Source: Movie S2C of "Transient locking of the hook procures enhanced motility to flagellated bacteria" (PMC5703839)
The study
The authors film fluorescently labelled flagellar filaments of bacteria swimming in restrictive media (soft agar and a liquid crystal) to study what the filament does when the rotary motor changes its direction of rotation.

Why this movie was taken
It is one of the liquid crystal recordings, a medium used because earlier work showed that it confines bacterial swimming to a line, which simplifies analysis. The bacterium is Salmonella strain EM800, which makes a single flagellum, in about 12 wt% disodium cromoglycate. Green is an AlexaFluor dye on cysteines in the filament protein FliC. The authors infer rotation from filament shape: normal (left-handed) means counterclockwise; curly or semi-coiled (right-handed) means clockwise. Single panel, fluorescence, 100x objective, 2 ms exposure. The printed clock runs from 0.00 to 6.72 s over 224 frames, about 30 ms apart. The round icon at right probably shows rotation direction, but this is not stated. No scale bar is visible.

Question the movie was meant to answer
How do the shape, position and orientation of the filament, and the cell's movement, behave over time, particularly around any change in motor rotation?

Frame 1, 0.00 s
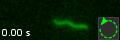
The system is one flagellum driving one Salmonella cell. A rotary motor in the envelope, powered by ion flow, turns a flexible hook and a helical filament, a tube of thousands of FliC subunits. Only FliC carries dye, so the cell body is unseen and must be inferred. From other work, counterclockwise rotation keeps the filament in its left-handed normal form, which pushes the cell from behind. When phosphorylated CheY binds the motor and switches it clockwise, the reversed torque can flip FliC subunits into right-handed packings, such as curly or semi-coiled. With a single flagellum, nothing else takes over thrust, and the aligned liquid crystal leaves the cell little freedom to turn sideways. The experiment therefore asks what the filament does when its motor reverses in a confined track.

At the start, the filament is extended as a shallow, open wave of roughly two turns, nearly straight along its axis. That fits the normal form and so counterclockwise rotation; the icon's arrow, if it reports rotation, agrees. Handedness itself cannot be read from this projection. The filament is probably trailing and pushing a cell attached at one end, but a single frame shows neither which end holds the cell nor whether it is moving.

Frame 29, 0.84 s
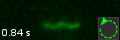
The motor is probably still turning counterclockwise, and the filament is driving the cell along in a slow, steady run. The filament shifts along its own axis in one direction, away from the rotation icon, by about a quarter of its length in 0.84 s. It keeps its shallow wave of nearly two turns, so the FliC subunits show no sign of switching to a right-handed packing. Since a normal filament turning counterclockwise pushes, the unseen cell body is probably ahead of the leading end. Normal filaments have a pitch of 2 µm or more (2.5–3 µm in E. coli [PMC7522084]); taking 2 µm, the speed is only a little over 1 µm/s, as expected against strong drag in this medium.

The waves run steadily along the filament from its leading end to its trailing end, by a little over three wavelengths, or about 4 turns per second. A left-handed helix turning counterclockwise sends its waves away from the cell, so this direction also puts the cell at the leading end. The whole filament advances only about 14% of a pitch per turn, so it slips heavily. Its axis also levels out from a slight tilt, perhaps as the liquid crystal's alignment guides the cell.

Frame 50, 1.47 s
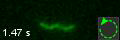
The motor still appears to be turning counterclockwise, and the cell continues its run in the same direction, somewhat more slowly. The filament advances by about 14% of its length in 0.63 s. On the assumed 2 µm pitch that is a little under 1 µm/s, roughly three quarters of the earlier pace. It keeps its length and its shallow wave, so nothing suggests that its FliC subunits have switched packing. The waves still run toward the trailing end, now at about 3 turns per second instead of 4.

Travel per turn is therefore nearly unchanged, and the run has slowed mainly because the filament rotates more slowly. Lower motor torque or a higher load on the unseen body could each reduce the rotation rate; the frames cannot separate these, and the slowing need not herald a reversal. The axis tilts slightly again, with the trailing end off line, so the levelling I credited to the liquid crystal's alignment was more likely wobble within a loosely guided track.

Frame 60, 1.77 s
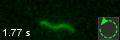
The motor has probably slowed to a stop, and the cell's run has stalled with its filament still in the normal form. The waves run toward the trailing end for about another half turn, slowing smoothly over several frames, and are parked by about 1.65 s. Such a gradual stop makes whole turns hidden between exposures unlikely. High load or a prelude to reversal could each explain it. The rotation icon is unchanged, so it does not register the stop.

Travel ends with the rotation. Over 0.30 s the filament makes no clear net advance: it edges forward until about 1.65 s, then eases back by about 3% of its length, too little to call backward swimming. It keeps its length and shallow wave of about two turns, so the FliC subunits show no visible switch to a right-handed packing.

The filament also tilts further, its trailing end swinging off the earlier line of travel. That supports a loosely guided track, with the flexible hook or the unseen body probably allowing the swing. Clockwise rotation is not demonstrated: torque can reverse before a filament changes shape, but nothing here shows that it has.

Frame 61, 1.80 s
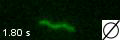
The motor has probably stopped turning, leaving the filament parked between rotation states. The authors' icon switches here from a rotation arrow to a struck-through circle, most likely meaning no rotation, although it could mean that direction could not be assigned. The filament itself fits a pause: over 30 ms both ends hold their places to within the blur, the tilt persists, and crests and troughs stay almost where they were. This continues the stop already visible from about 1.65 s, so the icon follows the loss of rotation and does not mark its start.

The wave looks slightly flatter, a change too small to call a new form. Staying normal is expected if torque falls away, because in other work this is the relaxed FliC packing; reaching a right-handed form usually takes clockwise torque. The pause may reflect CheY-P acting on the rotor's switch complex, or simply a stall under load. Neither is visible, and no clockwise rotation is yet shown.

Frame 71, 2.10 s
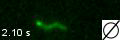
The pause breaks, and the filament begins to deform at its leading end, where I inferred the cell and motor to be. Until about 1.95 s it is nearly parked, slipping back by a further 2–3% of its length. This slow retreat could be elastic recoil, or a normal filament beginning to be turned clockwise; it is too small to decide. Then both ends shift in the earlier direction of travel, the trailing end about twice as far, so the filament looks roughly a tenth shorter. From about 2.04 s a compact bright spot builds at the leading end, while the rest keeps its shallow normal wave.

The spot probably means that the dyed FliC tube is packed into less projected length, as if bent steeply or coiled tightly. That suits a motor beginning to turn clockwise: in other work, its torque converts the filament into a right-handed form, and conversion should start at the motor end. A bend driven by the hook could look the same. In another liquid crystal recording of this study, a filament first forms a visible hook at this end and doubles back.

The struck-through icon persists through this motion, so it may mean direction unassigned, not rotation stopped as I favoured at 1.80 s.

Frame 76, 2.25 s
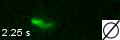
The motor has very probably begun turning clockwise, and the filament changes progressively from the motor end outward. The compact bright spot grows steadily into a thick, dense segment covering about half of the visible filament, while the shallow normal wave beyond it shrinks to a short, faint tail. The trailing end is drawn in more than twice as far as the leading end advances, so the whole filament loses at least a quarter of its projected length in 0.15 s.

The filament's total signal hardly changes, but the dense segment carries about twice the signal per unit length of the normal wave, so FliC tube is overlapping or packed there. A filament doubled back on itself would do this, its tail being pulled toward a bend that moves forward more slowly. Another liquid crystal recording of this study shows just such a fold, with the free arm drawn round the bend. Tight right-handed coils, especially semi-coiled ones, could also double the density; the turns are unresolved.

The leading end's advance is therefore probably the bend moving forward over or beside the unseen body, and need not mean that the cell is swimming. The icon still assigns no direction, perhaps because the change is incomplete.

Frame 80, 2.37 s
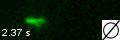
The change sweeps through the rest of the filament, so the motor is very probably still turning clockwise. The normal tail is drawn in and loses its shallow wave by about 2.31 s. Within another frame or so the filament is a thick, blunt-ended bar about half its original length, with a faint lobe beside it that shifts toward the leading end and fades. That lobe is probably the free tail, pulled along the other arm of a folded filament toward the bend; one side of a wide coil could look similar. The turns remain unresolved, so curly and semi-coiled cannot yet be told apart.

The trailing end retracts quickly until 2.34 s and then holds, while the leading end keeps advancing, so the filament re-extends slightly. Over the whole interval the leading end gains about a quarter of the filament's length, several times faster than the earlier run. A shrinking normal tail is unlikely to push that hard, so this favours the bend travelling forward past the unseen body. A coil winding forward around the body, as in some polar-flagellated bacteria [PMC11853445], or a coil pulling the cell remains possible.

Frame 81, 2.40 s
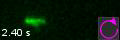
The motor is now called clockwise by the authors: their icon changes from the struck-through circle to an arrow pointing the opposite way to the one shown during the run. Because they infer rotation from filament shape, this means they judge the filament to be right-handed; it is not an independent measurement of torque. The filament agrees, being a compact, nearly straight bar with no normal tail left and only a faint trace of the side lobe.

Its ends move by little more than the blur in these 30 ms, so the icon marks a late stage of the switch, not its start. Clockwise torque probably began near 2.04 s, when the bright spot appeared, giving about 0.3 s for the change to travel along the filament. The struck-through period therefore probably covered both the pause and the conversion. The bar is still only about half the original length, so folding or tight coiling persists and the filament has not settled. Curly and semi-coiled remain unresolved, as does whether the filament surrounds the unseen body; steady motion from here should show which way it now drives the cell.

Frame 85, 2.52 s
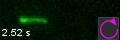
The clockwise-driven filament is opening out: it lengthens by a third or more in 0.12 s and becomes a thinner, straighter bar. The side lobe is almost gone by 2.43 s, as the trailing end springs back slightly. After that the trailing end holds, although compression may trim its tip, while the leading end keeps advancing. The bright, dense part shrinks into the leading end; behind it, the signal per unit length falls nearly to that of the original single filament.

This fits a fold paying out. A single strand is left behind the bend, and only the last piece of the free arm still overlaps it at the front. The held trailing end would then be the motor end, and the filament would be passing to the other side of its motor, as it visibly does in another liquid crystal recording of this study.

This is extension, not yet swimming of the whole filament in either direction. A right-handed coil anchored at its trailing end and uncoiling forward around the body would look similar. The filament's form remains unresolved.

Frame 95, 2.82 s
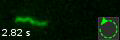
The motor has probably just switched back to counterclockwise, ending a clockwise episode in which the cell shows no clear swimming. The icon assigns clockwise through 2.79 s and counterclockwise at 2.82 s, roughly 0.4 s in all. Until about 2.67 s the filament keeps lengthening, its trailing end fixed and its leading end advancing. By 2.58 s its signal is even from end to end, so no doubled part remains and the filament lies almost wholly ahead of its fixed end. The leading end then eases back, and from 2.73 s the rear part bends off line.

By 2.76 s the filament shows fine, narrow waves about half as long as the earlier normal ones. In E. coli, curly filaments likewise have about half the normal pitch [PMC7522084], so this fits the right-handed curly form better than a wide semi-coil. It weakens wrapping around the unseen body, though neither is excluded.

At 2.82 s a step, partly sharpened by compression, separates two offset halves. The front half still has its fine wave, while the rear half has lost it. This is probably a junction between FliC packings as reconversion begins at the rear, where the fold would have left the motor; a buckle at mid-filament could look similar. Recovery of the normal form is not yet shown.

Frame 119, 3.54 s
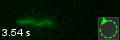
The motor is very probably turning counterclockwise again, as the icon indicates, and the filament has returned to its normal form. The long, shallow wave appears first in the half nearer the icon, while the far half keeps its fine wave until about 2.97 s; by about 3.03 s one continuous normal wave spans the filament, about a tenth longer. The step at 2.82 s was therefore probably a junction of FliC packings. Recovery from the icon-side end suggests that the motor now sits there.

The waves then run away from the icon at roughly 5 turns per second, opposite to their direction in the first run. A counterclockwise normal helix sends waves away from its motor, so this is strong support for the filament having passed to the other side of its motor during the clockwise episode.

Until about 3.18 s there is almost no net travel despite this rotation, as if the body had first to be freed or realigned. Then both ends shift toward the icon, opposite to the first run, with the middle moving about a tenth of the filament's length by 3.54 s. A normal filament pushes, so the cell probably lies on that side. Dimming and blur probably reflect defocus.

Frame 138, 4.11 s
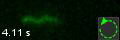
The cell is very probably in a second counterclockwise run, now in the direction opposite to the first. Both ends of the filament move toward the icon by similar amounts, about 13–15% of its length in 0.57 s. At the assumed 2 µm pitch this is about 1 µm/s, within the range of the first run. The filament keeps its length and two shallow turns, with no new FliC switch, and its waves keep running away from the icon at about 4 turns per second, as in the first run but reversed.

Continued travel of the whole filament confirms reversal and argues against a coil slipping back off the body. Rotation rate, travel and wave direction all match a mirror image of the first run: a normal filament pushing both times, with its orientation relative to the track flipped and the unseen body ahead on the icon's side.

The filament also drifts sideways by about half its axial advance. Its track may be oblique or loose, or fluid may be carrying it, so passive drift could account for part of the travel.

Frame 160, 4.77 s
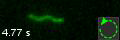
The second counterclockwise run continues and then stops, although the icon still shows counterclockwise. Until about 4.56 s both ends advance toward the icon by about 15% of the filament's length, a little over 1 µm/s on the assumed pitch. The waves run away from the icon by about two wavelengths, or 4–5 turns per second. The filament keeps its length and roughly two shallow turns, so there is no sign of a new FliC switch. The sideways drift I noted at 4.11 s does not persist while the axial advance does, which weakens passive carriage by fluid and favours thrust from the flagellum.

At about 4.56 s rotation and travel cease together. From one exposure to the next the crests become nearly parked, and neither end gains more than a small fraction of the filament's length by 4.77 s. The motor has therefore probably stopped or nearly so, more abruptly than before the first conversion. The crests even creep slightly toward the icon, which could be recoil of a twisted hook. The joint loss of rotation and thrust shows that the run depends on the motor, but the stop alone need not predict reversal.

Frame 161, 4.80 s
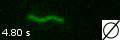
The motor has probably been stopped since about 4.56 s, and the authors now register it: their icon changes to the struck-through circle while the filament is still normal. The same symbol came before the first switch, where it also followed a stop already visible in the waves and then covered the conversion. The filament's ends hold their places within the blur, and the two shallow turns persist with no bright, compact segment, so no FliC repacking is visible.

The middle crest and trough sit about a fifth of a wavelength nearer the icon than 30 ms before. This only undoes an equal shift in the opposite direction one exposure earlier, along with a brief tilt, so it leaves no net rotation. The helix probably twitched through about a quarter turn and back, as a flexible hook under little torque might allow; it is not evidence of a first clockwise turn.

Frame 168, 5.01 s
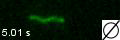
The motor is probably hovering between rotation states, and the filament makes a small deformation that mostly reverses without a completed switch. By 4.86–4.89 s the trailing end has drawn toward the icon by about an eighth to a sixth of the filament's length. The leading end advances about half as far and becomes a small bright spot, leaving the filament slightly shorter. By 4.98 s the trailing end has slipped most of the way back and the spot has weakened. The crests stay parked relative to the filament throughout, so no sustained rotation accompanies the surge.

This resembles the start of the first conversion at 2.10 s, and it again begins where I inferred the motor to be, now at the opposite end of the filament. Brief clockwise torque may have bent the hook or repacked a little FliC near the motor, then eased. Tilt or a focus change could look similar, and compression makes the leading end's position less reliable.

The shallow normal wave persists and the icon assigns no direction, so no clockwise state is established. The second run remains stalled; the slip back is too brief to call backward swimming.

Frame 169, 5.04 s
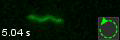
The motor has probably resumed counterclockwise rotation without completing a switch: the authors' icon returns from the struck-through circle to the arrow shown during both runs. The filament begins to support this. Its middle crest and trough move away from the icon by about an eighth of a wavelength, after being parked for nearly half a second. A counterclockwise normal helix should send its waves that way if the cell lies on the icon's side, although one step cannot prove it. The trailing end slips back by only a few percent of the filament's length, and the bright spot at the leading end has faded into the second turn. The filament never showed the doubled bar or fine waves of the clockwise episode.

The interruption therefore looks like a pause or aborted reversal, perhaps because few CheY-P molecules were bound. Its icon lasts 0.24 s, but the waves had been parked since about 4.56 s, so the motor was idle for about 0.5 s. The trailing end's retreat is probably elastic return, not backward swimming; renewed forward travel is not yet visible.

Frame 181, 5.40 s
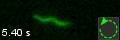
The motor is very probably turning counterclockwise again, and the cell has resumed its second run in the same direction as before the interruption. Both ends of the filament advance toward the icon from soon after 5.04 s, by about 15% of its length. At the assumed pitch that is nearly 2 µm/s, about half again as fast as before the motor stopped. The waves run away from the icon by a little over two wavelengths, or about 6 turns per second, also faster than before, while the two shallow turns persist with no FliC switch. Travel per turn is about 14% of a pitch, close to its value in both earlier runs, so the faster rotation accounts for most of the extra speed.

This supports an aborted reversal at 4.80–5.04 s. After the full clockwise conversion, travel and wave direction reversed; after this partial deformation neither did. Flipping the filament to the cell's other side may therefore require complete conversion, though each outcome was seen only once.

The filament tilts further as its leading end swings off line, yet travel continues, so tilt is a poor predictor of stalling. A loose or oblique track could explain it.

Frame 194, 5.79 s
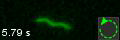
The motor is very probably still turning counterclockwise, as the icon shows, but the cell's second run has almost stalled: the filament rotates while carrying the cell forward very little. Both ends gain only about 3–5% of the filament's length by 5.58 s and then hardly move. The two shallow turns persist, with no bright or compact segment to suggest FliC repacking.

The crests move steadily away from the icon throughout, by about one and a half wavelengths in 0.39 s, or 3–4 turns per second, slower than the 6 per second just before. This remains the direction expected with the motor on the icon's side.

Unlike the earlier stalls, this one comes without the crests parking. Rotation slows by about 40%, but travel per turn also falls by more than half, to about 6% of a pitch, so slower rotation alone does not explain the lost travel. Probably the unseen body meets more drag or an obstacle, which would load the motor as well. The filament also drifts sideways by about 6% of its length, perhaps through fluid motion or a loose track.

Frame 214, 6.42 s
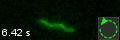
The motor appears to keep turning counterclockwise and then stop rather abruptly, while the cell's second run continues only weakly. Until about 6.12 s the crests travel away from the icon by about one wavelength, again 3–4 turns per second. Both ends of the filament advance toward the icon by about 5% of its length, near half a micrometre per second at the assumed pitch. Each turn thus yields only about 7% of a pitch of travel, half its earlier value, so the high drag or obstacle suggested at 5.79 s has scarcely eased.

From about 6.12 s the crests are nearly parked, shifting by no more than about a quarter of a wavelength by 6.42 s. The change takes only a frame or two, as at 4.56 s, and suggests that the motor has nearly stopped. The filament still creeps forward by 3–4% of its length, so travel falls off less than rotation does; elastic relaxation or drift may contribute. Similar parking came before both earlier interruptions, but the two shallow turns persist without a compact bright segment, and the icon stays counterclockwise, so no new reversal or FliC repacking is visible.

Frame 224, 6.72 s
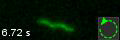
The motor has probably almost stopped, and the cell's second run ends the movie stalled. Over 0.30 s both ends of the filament stay within the blur. The crests remain nearly parked, whereas the recent 3 turns per second would have carried them almost a full wavelength. This extends the slowing noted at 6.42 s and favours a stalled or pausing motor, although near-whole turns between exposures could still hide rotation.

The wave creeps about a tenth of a wavelength toward the icon, flattening the trailing end and steepening the leading one. That is opposite to the counterclockwise wave motion seen earlier, so the motor may have slipped back slightly or the hook unwound, but the shift is close to the measurement limit. The two shallow turns persist without a compact bright segment, and the icon stays counterclockwise. FliC therefore stays in its normal packing, and the recording ends before showing whether this pause leads to another reversal.

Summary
One rotary motor turns one FliC filament and so drives an unseen Salmonella cell. During a first counterclockwise run (0–1.5 s), the normal filament travelled away from the icon at about 1 µm/s, assuming a 2 µm pitch, while its waves ran toward the icon at 3–4 turns per second. Rotation slowed to a stop by about 1.65 s. From about 2.04 s a bright, dense segment grew from the leading end, and by 2.40 s it had replaced the normal wave in a bar half the original length, very probably through clockwise torque. The authors call clockwise rotation from 2.40 to 2.79 s, when the filament opened out beyond its former leading end and showed fine waves. Counterclockwise rotation was called again at 2.82 s; the normal wave returned first at the icon-side end and spanned the filament by about 3.03 s.

The waves then ran away from the icon, and after about 3.18 s the filament travelled toward it, both opposite to the first run. Rotation and travel stopped together at about 4.56 s. A brief deformation at 4.80–5.04 s relaxed without a complete switch, and the same direction resumed. Travel weakened from 5.40 s while rotation continued, and rotation nearly stopped at about 6.12 s.

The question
The movie answers this largely for the filament, and only indirectly for the body. Filament shape is clear: normal, then dense and finely waved, then normal again (0.00, 2.10–2.40, 2.76 and 3.03 s). Travel reverses between two counterclockwise runs. A normal filament should push in both, so the filament very probably passed to the other side of its motor during the clockwise episode. Four things support this: wave direction reversed between the runs (0–1.5 and 3.0–4.56 s); the filament moved well past its former leading end (2.10–2.67 s); the normal form returned from the icon-side end (2.82–3.03 s); and deformation began at opposite ends in the two interruptions (2.10 and 4.86 s). The fine waves, half the normal wavelength, favour curly at 2.76 s, but the form during the dense stage is unresolved. The body is unseen, and rotation called from shape is not independent evidence of torque.

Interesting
1. The filament may have folded to change sides. The dense segment carried about twice the normal signal per unit length, the total hardly changed, and the tail was drawn in more than twice as far as the leading end advanced (2.10–2.25 s). Another liquid crystal recording of this study shows a visible fold. I am moderately confident; tight semi-coils could mimic it here. Labelling the body and marking one filament end would test it.

2. The motor paused without a completed switch. Waves were parked for about 0.5 s (4.56–5.04 s), the deformation at 4.86 s relaxed, and travel did not reverse. Flipping may need complete conversion, perhaps through a minimum clockwise duration. My confidence is low, with one example of each outcome. Many events could be compared, with an independent rotation marker.

3. Travel per turn was about 14% of a pitch in the first run and again at 5.04–5.40 s, but fell to 6–7% from 5.40 to 6.12 s. Body drag or an obstacle could explain this, while the full stops probably reflect the motor. I am fairly sure of the contrast, since wave motion can be followed between frames. A body label and tracer beads would separate drag from flow.

